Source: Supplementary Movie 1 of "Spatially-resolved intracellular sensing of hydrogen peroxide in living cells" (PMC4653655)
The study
The authors build HyPer-Tau, a hydrogen peroxide-sensing fluorescent protein (HyPer) fused to the microtubule-binding protein Tau so that it is anchored to microtubules rather than diffusing in the cytosol, and test it in cultured cells.

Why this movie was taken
It tests the sensor on hydrogen peroxide made by the cell itself. A single mouse macrophage (RAW 264.7 line) transiently expressing HyPer-Tau was incubated with bacterial lipopolysaccharide (LPS, E. coli J5, 14.3 µg/mL) for 15 min at 4 °C, then warmed to 37 °C to start LPS signalling and imaged by spinning disk confocal microscopy. Single panel: each frame is a pseudocolour map of the ratio of emission excited at 488 nm to that excited at 405 nm; a higher ratio means a more oxidised sensor. The colour bar runs from dark blue (low) to dark red (above 4.5). One frame per minute for 2 h; the printed clock runs from 0 to 7200 s. The delay between warming and the first frame is not stated. Scale bar 20 µm.

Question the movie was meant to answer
Does the sensor ratio change in a macrophage after LPS stimulation, and if so when and where in the cell, and does the cell's shape change?

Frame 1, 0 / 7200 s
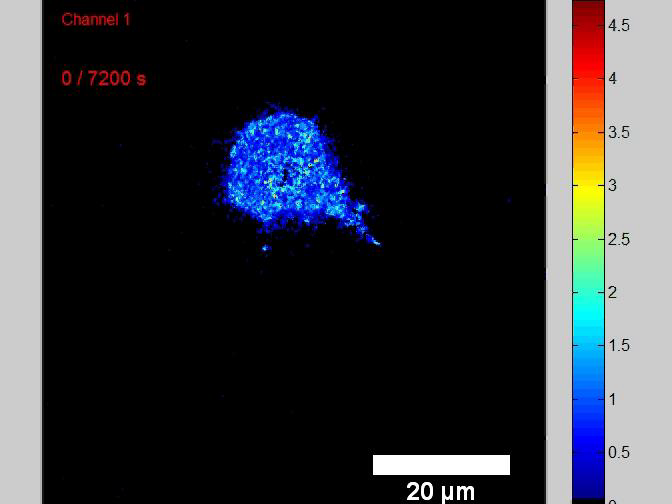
This RAW 264.7 macrophage should detect LPS through CD14 and the TLR4–MD-2 complex. In other work on macrophages, this signalling raises hydrogen peroxide, largely through NADPH oxidases that make superoxide, which dismutates to peroxide. Peroxide entering the cytosol is quickly removed by peroxiredoxins, catalase and glutathione systems, so it can stay local. HyPer reports the balance: peroxide drives a disulfide in its OxyR domain, raising the 488/405 ratio, and cellular thiol systems reverse it. Tau holds the sensor on microtubules, limiting its diffusion, so the map reports oxidation where microtubules run. The cold step probably let LPS bind while holding back signalling and membrane traffic; warming releases them, and the movie tests whether, when and where oxidation follows.

At clock zero the sensor is mostly reduced: the ratio lies around 0.5–1.5 throughout the cell, with no oxidised region. The isolated pixels near 2–3 are probably ratio noise where signal is weak. The macrophage is compact, about 16 µm across, with one tapering process roughly 8 µm long, so it is polarised but little spread. Because the delay after warming is unknown, this is a low starting state rather than a true unstimulated baseline. HyPer also responds to pH, so later ratio rises will need that caution.

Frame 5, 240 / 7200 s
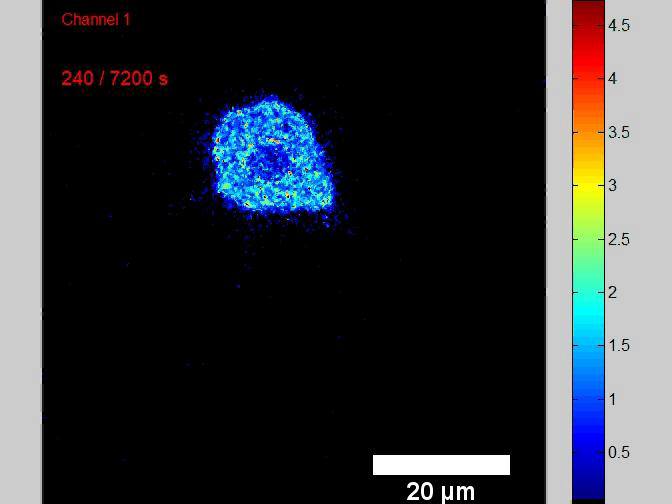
The macrophage's sensor ratio makes most of its early rise within one minute: the cytoplasmic mean goes from about 1.0 at 0 s to 1.25 at 60 s and reaches only about 1.3 by 240 s. The rise is spread through the cytoplasm with no clear source region, and the scattered pixels above 3 are best read as noise. In that same minute the cell centre does the opposite, falling from about 0.9 to 0.6 and becoming a distinct low zone about 5 µm wide. Opposite shifts are hard to explain by peroxide alone, so a change of focus or cell height on warming probably contributes. Early peroxide production outpacing thiol reduction, a more alkaline cytosol, which raises the HyPer ratio in other cells (PMC5378400), or microtubules regrowing after the cold step could also contribute.

The low centre is probably the nucleus, which interphase microtubules do not enter, so its ratio says little about nuclear peroxide.

The cell also loses its visible process, which thins to a detached-looking tip by 120 s and is nearly gone by 180 s, leaving a blunt corner. The cell probably retracted it, though its microtubules may have withdrawn or left focus.

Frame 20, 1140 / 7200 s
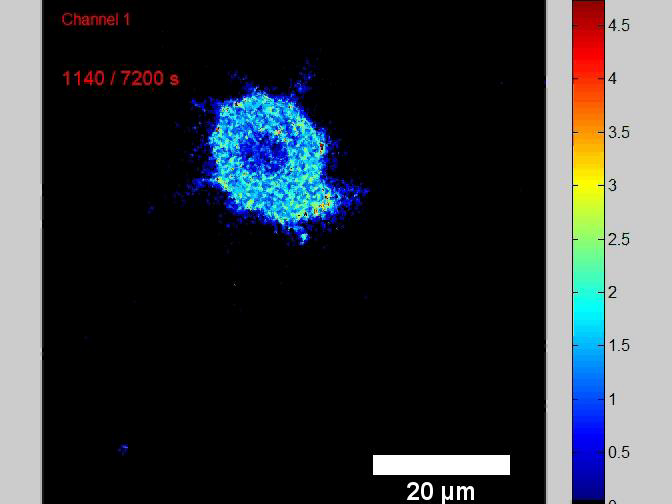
The macrophage is now spreading and probing with its edge while its sensor drifts more oxidised: the sensor-bearing area grows from about 265 to 325 µm² and the cytoplasmic mean climbs from about 1.3 to 1.45 without a sharp step. Where the first process was lost, signal returns by 360 s, a looped, ruffle-like extension forms by 540 s, and it becomes a diffuse fringe by 720 s. On the opposite side a thin process reaches about 8–10 µm at 840–1020 s and has shortened by 1140 s. Rac/Cdc42-driven actin remodelling after TLR4 activation, or simply recovery from cold, would fit. In other work RAW 264.7 macrophages push ruffles from microtubule-free cortex (PMC9866147), which would explain why most of these extensions carry little sensor and read an unreliable 0.5.

The corner behind the loop holds the first candidate oxidised region: pixels of about 2.5–4 cluster there at 300 and 420 s, again at 720 s, and more persistently from 960 to 1140 s. The loop itself briefly reads 2–3 at 600 s. NADPH oxidase activity at ruffling membrane could supply peroxide there, but local pH, or movement between the two excitations, could also contribute.

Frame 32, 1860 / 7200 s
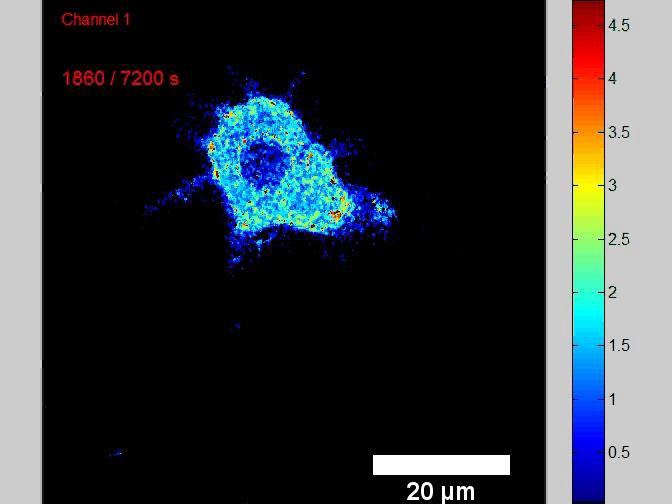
The macrophage is spreading and polarising, while its bulk sensor oxidation levels off: the cytoplasmic mean stays near 1.5 from about 1260 s (middle half 1.2–1.9), suggesting peroxide supply and thiol reduction are roughly balanced. The sensor-bearing body advances about 2–3 µm at the already active corner. That corner throws out a loop at 1200 s whose far end briefly reads 2–3; the fringe shrinks by about 1500 s, then re-extends as an arc at 1740 s and reaches roughly 6 µm beyond the body at 1860 s, fitting repeated protrusion of a thin, sensor-poor lamella. A process on the opposite side now persists, about 10 µm long. Another corner is drawn out where a thin process had extended by 1260–1380 s, sending out a short spike at 1800 s and leaving a concave edge between the two corners. Adhesion at the corners with actomyosin tension between them would probably produce this shape.

High pixels recur at the advancing corner, strongest around 1380 s and again at 1860 s, supporting local oxidation. However, similar pixels appear along the opposite margin and around the nucleus, so edge motion and ratio noise remain plausible.

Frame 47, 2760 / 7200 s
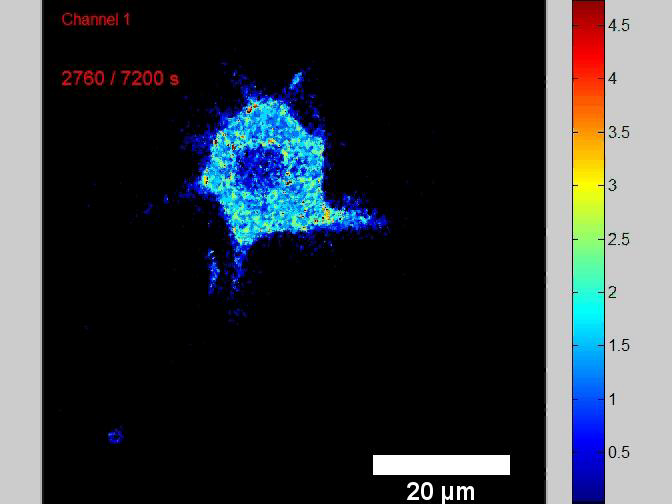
The macrophage gives up its broad leading corner and shifts to a body with thin processes, while the cytoplasmic mean stays on its plateau near 1.5. The corner that had been advancing tapers between 2160 and 2460 s, and the sensor-bearing body withdraws about 3–4 µm, leaving a narrow process roughly 9 µm long. Rho-driven contraction around a retained adhesion would probably produce this shape. The neighbouring corner meanwhile protrudes: a pointed extension at 1920 s grows to about 7 µm, opens into a loop at 2040 s and is lost by 2160 s, before a tapered process forms there by 2640 s. The long process on the opposite side has largely faded by 2760 s.

Oxidation now concentrates at these two corners. Clusters of 3–4 or more fill the neighbouring corner's extension at 1980–2100 s and return at its tip from 2460 to 2700 s. The tapering corner carries a patch in most frames, strongest at 2280 and 2580 s and still present at 2760 s. High ratio therefore accompanies both a protruding and a withdrawing corner, so protrusion alone does not explain it. Localised NADPH oxidase activity fits, but so does edge movement between excitations.

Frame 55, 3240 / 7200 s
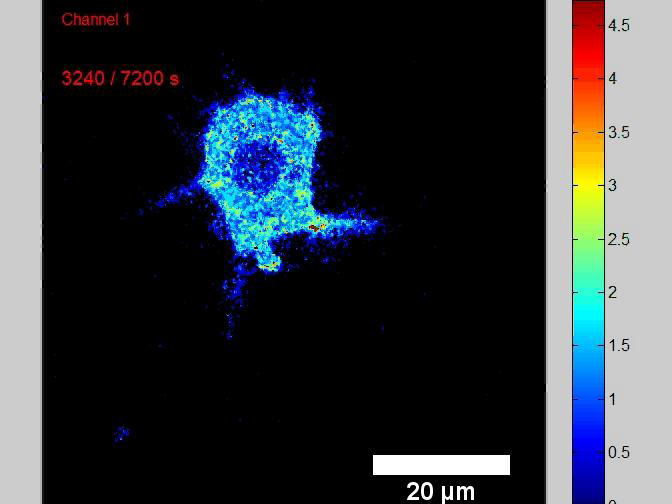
The macrophage's bulk oxidation begins to ease while its high-ratio regions settle at two corners: the cytoplasmic mean slips from about 1.5 to 1.4 after roughly 3060 s. At the base of the long persistent process, pixels above 3–4 cluster from 3000 s and remain at 3240 s. The neighbouring corner's process carries a rounded swelling at 2820–2880 s, and its tapered tip holds a high patch at 2940–3000 s; by 3180 s a pointed projection emerges beside it, which becomes a rounded knob about 3 µm long with a ratio near 2–3.

On the far side of the nucleus, a ruffle-like extension grows about 5 µm between 2940 and 3060 s and is gone by 3180 s, yet stays mostly at 0.5–2. Rapid protrusion is therefore not sufficient for a high ratio, which favours a property of those corners, perhaps local NADPH oxidase activity. Microtubule bundles crowding into the corners could also matter, because the ratio falls wherever the sensor is sparse, and pH or thickness effects remain possible.

The opposite process is visible again from 2820 s, so its earlier fading was temporary or a focus effect.

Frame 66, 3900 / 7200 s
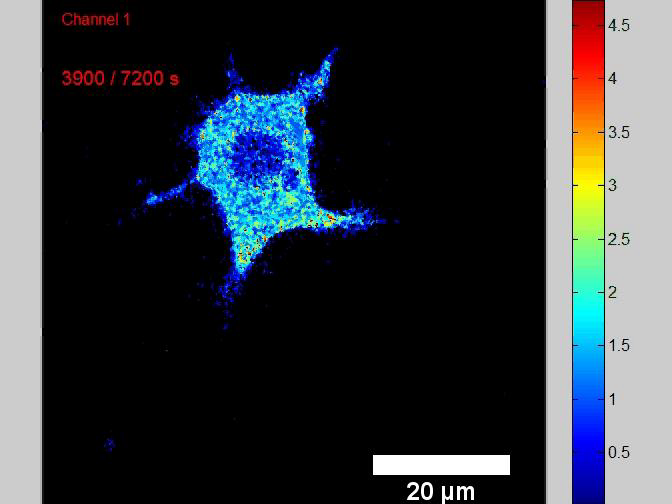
The macrophage is becoming stellate, and its two oxidised corners persist while the bulk cytoplasm becomes slightly less oxidised, its mean falling from about 1.4 to 1.3. Thiol reduction slightly outpacing supply would fit the bulk decline, though bleaching or focus could contribute. Pixels above 3 recur at the base of the long process through 3900 s. The neighbouring corner absorbs its knob by 3360 s, then holds a similar patch from 3480 s as it tapers and advances about 2–3 µm, with a faint hooked extension leaving it at 3660–3720 s. Persistence over several minutes makes random noise or edge movement between excitations a weaker explanation. Sustained local peroxide supply, or weaker local thiol reduction, would fit, but pH remains untested.

On the far side of the nucleus, a looped ruffle appears at 3480 s and is gone by 3600 s. A tapered process about 8 µm long stands there by 3900 s, mostly at 0.5–2, so process formation alone still does not predict oxidation. The opposite process extends to roughly 14 µm by 3780 s, then shortens to about 8 µm. Concave edges between corners suggest adhesion resisting actomyosin tension, with microtubules probably entering the processes.

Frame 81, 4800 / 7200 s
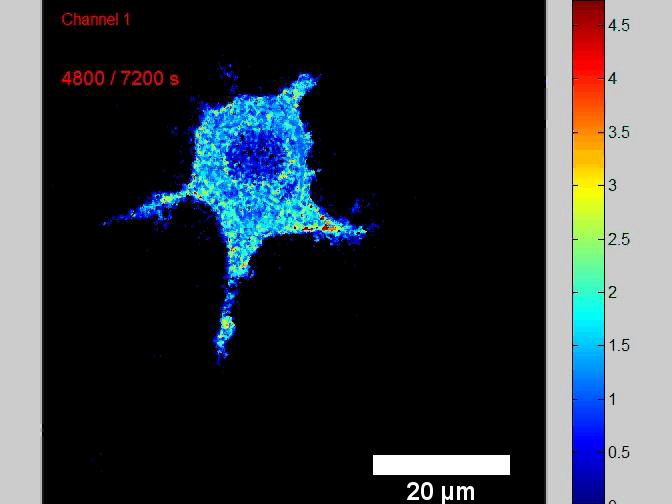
The macrophage consolidates its stellate form, while bulk sensor oxidation sits below its earlier plateau, at a mean near 1.3 until about 4500 s and then about 1.36. From the neighbouring corner, a thin process extends about 10 µm by 4080 s and persists, reaching roughly 12–13 µm at 4800 s with a small swelling along it. Microtubules probably enter and stabilise this process, since the sensor becomes detectable along more of it. The opposite process repeatedly breaks up and refills, and the one beyond the nucleus shortens, re-extends by 4680 s and is blunt by 4800 s, so these remain dynamic. A short side projection at 4320 s is gone by 4680 s.

The corner at the base of the long process holds pixels above 4 through most of this period and is usually the most oxidised margin. The neighbouring corner's patch peaks near 4620 s and weakens by 4800 s. Oxidation there is therefore recurrent and reversible, as expected if thiol systems re-reduce HyPer when supply falls. The new process's swelling and the opposite process now reach about 2–3, so higher ratios are not confined to two corners. At 4800 s the highest pixels line one concave margin, where edge movement between excitations could contribute.

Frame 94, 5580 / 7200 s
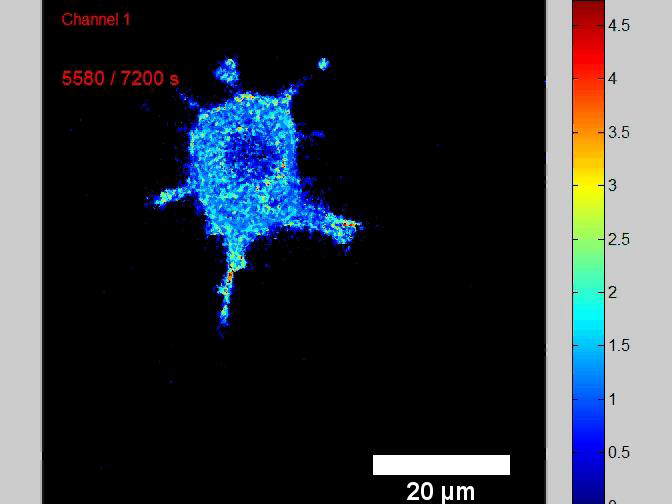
The macrophage partly withdraws its processes while its oxidised regions move outward. The opposite process shortens from about 14 µm at 5040 s to 3 µm at 5460 s, then partly regrows. The one beyond the nucleus extends with a swollen end by 5040 s, retracts by 5340 s, and starts out again. Short knobbed projections appear and vanish nearby. By 5580 s the neighbouring corner's taper has drawn in and the concave margins have flattened, probably as adhesions release and tension redistributes.

Local oxidation now reaches its highest values so far. The neighbouring corner's patch is back by 4860–4920 s, peaks at 5280 s, and narrows to the process's root. At the long-persistent corner, high pixels shift from the base into the process's end, which widens into lobes by 5460 s and peaks at 5520 s before weakening at 5580 s. Clustering within this wide end argues against edge movement alone; local NADPH oxidase activity would fit, but so would pH. The cytoplasm eases only slightly, from a mean near 1.35 to 1.3, perhaps because reduction slightly outpaces supply, though bleaching could contribute.

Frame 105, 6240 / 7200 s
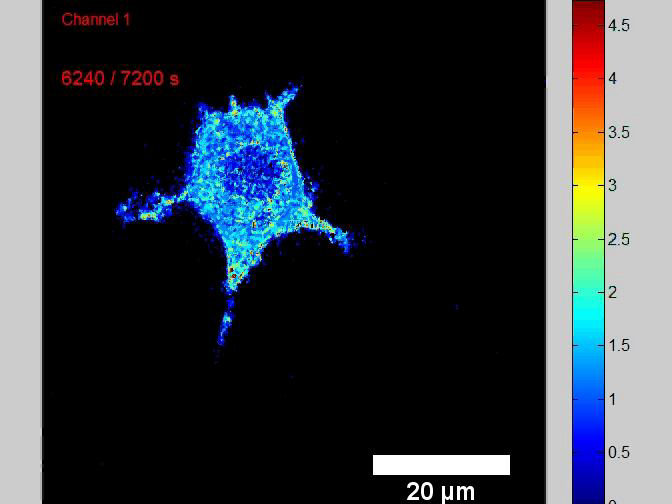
The macrophage restores its stellate tension and shifts its body about 2 µm toward the neighbouring oxidised corner, so the earlier flattening was temporary. From 5820 s this corner draws out into a broad, sensor-bearing taper with concave margins, while the edge beyond the nucleus withdraws and the nucleus moves the same way. Because the other processes do not shift together and a speck outside the cell stays put, this is probably cell movement rather than stage drift.

Oxidation keeps flickering at both corners, with clusters above 4. The neighbouring corner is strongest at 5640 s and becomes patchier. In the long-persistent process the patch peaks at 5820 s, moves from the lobed end back toward the base by 5880–6000 s, stays strong at 6060–6180 s, and dips only in the 6240 s frame as the process narrows. Reversible peroxide supply fits, though pH or thickness could contribute.

The thin process beyond the nucleus reaches about 10 µm at 6000 s, mostly at low ratio, then shortens to 4–5 µm; the opposite process retracts and regrows as a looped extension. The cytoplasmic mean drifts only slightly lower, to about 1.25.

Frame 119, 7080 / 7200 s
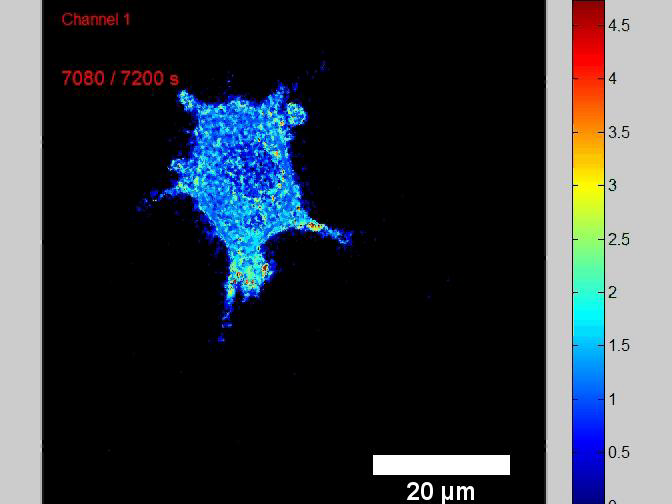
The macrophage keeps its two main oxidised corners while reshaping its edge, and its body hardly advances: the nucleus stays nearly in place, so the earlier shift has paused. At the long-persistent process, pixels above 3–4 are back near the base by 6300 s, weaken around 6600–6720 s and at 6840 s, and return in a narrow band at 7080 s, so this oxidation flickers over minutes rather than holding steady.

Beyond the nucleus, a process about 11 µm long with a swollen end extends at 6420–6600 s and then shortens, mostly at low ratio. The neighbouring corner stays tapered until a faint loop leaves its side at 6720–6960 s; by 7020 s this has filled into a rounded lobe beside a patch above 4, and by 7080 s the corner's end is a lobed fan about 6 µm wide. Actin-driven ruffling, then filling with sensor-bearing cytoplasm and probably microtubules, would produce this. Rounded knobs beyond the nucleus mostly stay at 1–2.3, again favouring a property of the corners over protrusion itself.

However, the opposite process also shows pixels near 3 at its base as it retracts at 6660–6960 s, so thickening or pH remains plausible. The cytoplasmic mean holds near 1.23, making the lasting response local rather than a progressive whole-cell rise.

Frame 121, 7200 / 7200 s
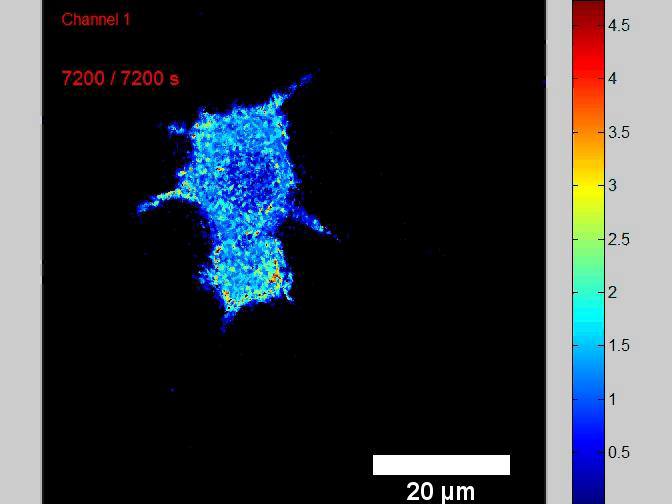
The macrophage ends the movie spreading actively at the neighbouring oxidised corner. Its lobed fan broadens from about 6 to 10 µm within two minutes while its front advances only about 1 µm, and sensor-bearing cytoplasm fills it behind a narrower neck. Rac-driven lamellar spreading followed by microtubule entry would probably produce this. Pixels of about 2.5–4 cluster at the front at 7140 s, then line its rim and one side, while the interior stays near 1–2. Peroxide made at the membrane and removed inward would fit, but so would edge movement between excitations or microtubule bundles gathered at the rim, which other macrophages form (PMC9866147).

The long-persistent process loses its high ratio between 7140 and 7200 s as it thins, showing rapid reversal or loss of usable signal. The opposite process fills and reaches 2–3 at its root, so raised ratios are not exclusive to the two corners.

Over two hours, the compact cell became stellate, with a modest early bulk rise that later faded by about half and recurring edge hotspots. Without unstimulated or pH controls, this movie cannot assign either to LPS-induced peroxide.

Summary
LPS should activate this macrophage through TLR4, and in other work this raises hydrogen peroxide partly through NADPH oxidases. Peroxide oxidises HyPer and cellular thiol systems reverse it, so the ratio reports their balance near microtubules. At 0 s the sensor was mostly reduced (about 0.5–1.5) in a compact cell with one short process. The cytoplasmic mean rose from about 1.0 to 1.25 by 60 s, a step that coincided with a drop over the nucleus and so may partly be focus. It then climbed slowly to about 1.5 by 1260 s, held until about 3000 s, and declined to about 1.3 by 4000 s and 1.23 at the end. Patches above 3 clustered at one corner from 300 s and at a second from about 1980 s; after that one of the two was the most oxidised margin in almost every frame, strongest around 5200–5640 s, though each patch weakened and returned within minutes. Meanwhile the macrophage spread from about 265 to 430 µm² by 3060 s, extended and withdrew processes, became stellate by 3900 s, shifted its body about 2 µm by 6240 s, and spread a sensor-filled fan from the second corner at 7080–7200 s. Actin protrusion, adhesion and actomyosin tension would probably produce these shapes.

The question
The movie answers this partly. The ratio does change: a modest, cytoplasm-wide rise separates 0 s from 1140 and 1860 s and about half of it is lost later, and local patches appear at one corner from 300 s, occupy two corners from 1980 s, move outward by 5460–5520 s and line the fan's rim and one side at 7200 s. Shape clearly changes, from compact (0 s) to stellate (3900 s) to fan-bearing (7200 s). The cause is not shown. With one cell, no unstimulated or cold-only control, no pH control and an unknown delay after warming, neither ratio nor shape changes can be assigned to LPS. Noise and edge movement between excitations limit the smallest patches, and because the ratio drops wherever the sensor is sparse (nucleus, thin fringes), crowding of microtubules at corners could raise it there.

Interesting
First, high-ratio patches fade and return within minutes at the same two corners, while several fast protrusions elsewhere stay low. Peroxide supply or thiol reduction may differ locally. Confidence is moderate for the pattern, low for the cause. Compare Tau fused to pH-only SypHer, and inhibit or delete NADPH oxidase subunits.

Second, the corner that carried recurring patches from about 1980 s later drew the body toward it and spread the fan. Local oxidation might favour spreading, or both might follow from signalling or adhesion there. Confidence is low, since the other oxidised corner thinned. Track many cells with an actin marker, testing whether oxidation precedes spreading and whether locally generated peroxide, for example from light-activated KillerRed, induces it.

Third, the cytoplasmic ratio declines from about 3100 s while local patches persist and even strengthen. Antioxidant capacity might adapt in the bulk but not at edges. Confidence is low because bleaching or focus could contribute. Image unstimulated cells identically, then add peroxide and DTT to calibrate the sensor's range.

